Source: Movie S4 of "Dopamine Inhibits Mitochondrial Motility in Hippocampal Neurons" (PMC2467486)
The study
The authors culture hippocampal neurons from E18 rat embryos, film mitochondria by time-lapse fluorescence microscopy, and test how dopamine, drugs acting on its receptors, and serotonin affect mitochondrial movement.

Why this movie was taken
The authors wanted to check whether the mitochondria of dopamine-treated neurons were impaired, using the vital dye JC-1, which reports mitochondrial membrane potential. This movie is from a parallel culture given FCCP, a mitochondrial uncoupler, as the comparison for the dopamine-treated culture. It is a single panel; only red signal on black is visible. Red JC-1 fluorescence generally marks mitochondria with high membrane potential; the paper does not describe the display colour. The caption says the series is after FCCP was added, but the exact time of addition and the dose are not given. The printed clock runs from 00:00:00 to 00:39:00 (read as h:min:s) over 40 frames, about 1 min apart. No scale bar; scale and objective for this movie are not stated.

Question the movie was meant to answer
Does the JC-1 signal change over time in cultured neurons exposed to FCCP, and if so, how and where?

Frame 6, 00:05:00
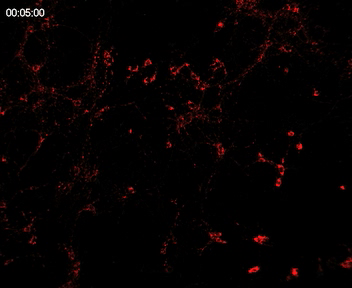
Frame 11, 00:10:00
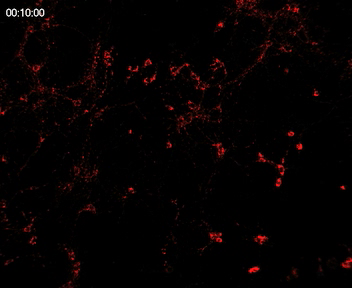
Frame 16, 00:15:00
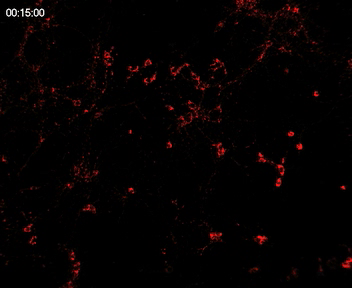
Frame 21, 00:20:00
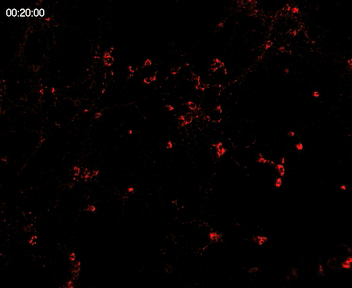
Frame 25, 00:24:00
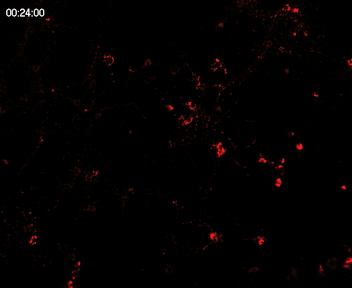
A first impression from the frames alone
Each soma fails in a step after its own long delay. Seen: somata hold their signal for very different times, from under 10 min near the lower edge to over 39 min at the lower right, then many fall within one to three minutes while neighbours do not change. Established: FCCP usually depolarises within minutes, and permeability transition or exhausted ATP for reverse ATP synthase can give threshold behaviour. Inference: the movie may report the distribution of energy reserves between cells rather than the kinetics of FCCP. A population average would look like a smooth decay and hide this.

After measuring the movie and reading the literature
Mitochondrial dye clusters fail in staggered steps
In the one movie of cultured brain cells given an uncoupling drug, 37 of 40 clusters of dye-labelled mitochondria lost their red signal, at times from about 3 minutes to the end of the 39-minute film, and 24 of those 37 lost most of it within three minutes rather than fading smoothly.

What cannot be tested comes first. The movie has one colour channel, no stated dose, addition time or scale, and no companion FCCP movie, so neither cause nor repetition can be settled.

What is seen: averaged over the field, the red JC-1 signal falls as one smooth curve centred near 22 min. Individual clusters do not. Of 40 compact objects, 37 collapse and three persist to 39 min. A delayed decay fits with a delay of at least 3 min in 35 of 37, and 24 of 37 lose at least 60% of their fall in three minutes. Before falling, 26 of 37 brighten by more than 10%. A common-onset exponential is better in only 2 of 70 regions. Drift, saturation, compression blocks and the keyframe do not explain this. Not everything steps: 12 of 70 regions take more than 10 min for most of their fall.

In Movie S3, same dye and interval with dopamine, none of 14 objects collapses in its first 40 min. Later windows contain one or two faded objects each, and one abrupt fall. S3 is not untreated, and its light dose is not stated.

The unit of failure needs narrowing. Twenty-five of 37 objects fall together; four clearly do not. Three split into contiguous patches that fail up to about 25 min apart. Whether such an object is one cell, several cells or glia is unknown, so 'each soma' is not established.

Interpretation: real local collapse of membrane potential is the likeliest reading, at about 55%. The main rival is that red JC-1 aggregates vanish at a threshold, turning a smooth decline into a step; brightening before collapse argues only mildly against it. Energy reserves running out through reversed ATP synthase is possible but unmeasured, and patches within one object would not suit a single shared ATP pool. Local permeability transition and light stress also remain open.

The source paper says fluorescence was 'extinguished over time'; I found no mention of staggering in the passages read, and none of the three figures opened shows JC-1. The nearest paper opened reports stochastic timing of mitochondrial depolarisation in single glutamate-treated neurons. Asynchronous depolarisation inside cells is reviewed for laser stress. What remains is the staggering under FCCP, in one movie, and a patchwise form in three objects. It is a new case of a known kind. TMRM with an ATP sensor, a timed dose, and oligomycin, cyclosporin and low-light arms would decide.

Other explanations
(1) JC-1 threshold: a smooth fall in potential crossing the aggregate threshold looks like a step (established dye chemistry). For: needs no bioenergetic switch. Against: 26 of 37 rise before falling, though condensation or continued dye loading could mask a decline. 30%. 
(2) Permeability transition or photo-oxidative collapse; overlaps with the main reading, as a cause of it. For: patchwise failure, rounding into blobs; asynchronous depolarisation under laser light is reviewed in PMC2680654. Against: 0 of 14 objects collapse in S3's first 40 min, but light dose unknown and FCCP could sensitise. 25%. 
(3) Uneven FCCP arrival. For: weak left-to-right trend (rho 0.36, p 0.002), near ROIs more alike (3.8 vs 6.6 min, permutation p 0.001, inflated by split ROIs). Against: nearby objects differ by >7 min, e.g. (292,273) at 5 and (253,269) at 12, and diffusion over a sub-millimetre field should take minutes (inference; scale unstated). 10%. 
(4) Mixed cell types or several cells per object. For: scale and type unstated; would explain patches and gradual regions without any subcellular effect. Untested; 35% for the patches. 
(5) Focus, bleaching, saturation, codec: disfavoured by checks. 3%. 
(6) Common-onset exponential decay: better fit in only 2 of 70 ROIs.

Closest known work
Nearest: PMC9313431 (opened by passages). Its Fig 3 caption: in glutamate-treated cortical neurons 'mitochondrial depolarization timing ... is stochastic' with TMRM traces of 10 neurons, coinciding with calcium deregulation. Same: delayed, abrupt loss at different times in individual neurons. Differs: glutamate not uncoupler, TMRM in quench mode. What is left as new: the staggering under FCCP with JC-1 and its patchwise form in 3 objects. 
PMC2680654 (opened by passages; review): separate mitochondria in a cell depolarise asynchronously under laser light. Same: subcellular asynchrony. Differs: no uncoupler, not these neurons. 
PMC5574314 (opened by passages): hippocampal astrocytes, JC-1, 1 uM FCCP for 5 min lowers the ratio with rounding of mitochondria. Same dye and drug; before/after only. 
PMC3587568 (opened by passages): rat hippocampal neurons, TMRM; FCCP redistributes dye within about 2 min; no delayed steps in passages read. 
PMC6994699 and PMC10627182, opened by passages: FCCP on fibroblasts and cardiomyocytes; no staggered collapse in passages read.

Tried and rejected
Common-onset exponential. Saturation, codec blocks, keyframe, drift. Delay set by starting brightness: rho 0.07, p 0.58. Dye released by a collapsing patch brightening its surviving neighbour: not supported, +7.6% near a collapse vs +10.1% with none nearby. My first count of 27 of 40 synchronous objects included objects that never collapsed; corrected to 25 of 37. My first patch traces were binned by drop time, which is circular; replaced by a contiguity test. Calling objects neuronal somata: not established. They are 7-22 px across, a soma fills about a quarter of the 63x panel in Fig 2, so the movie is probably at lower magnification (inference).

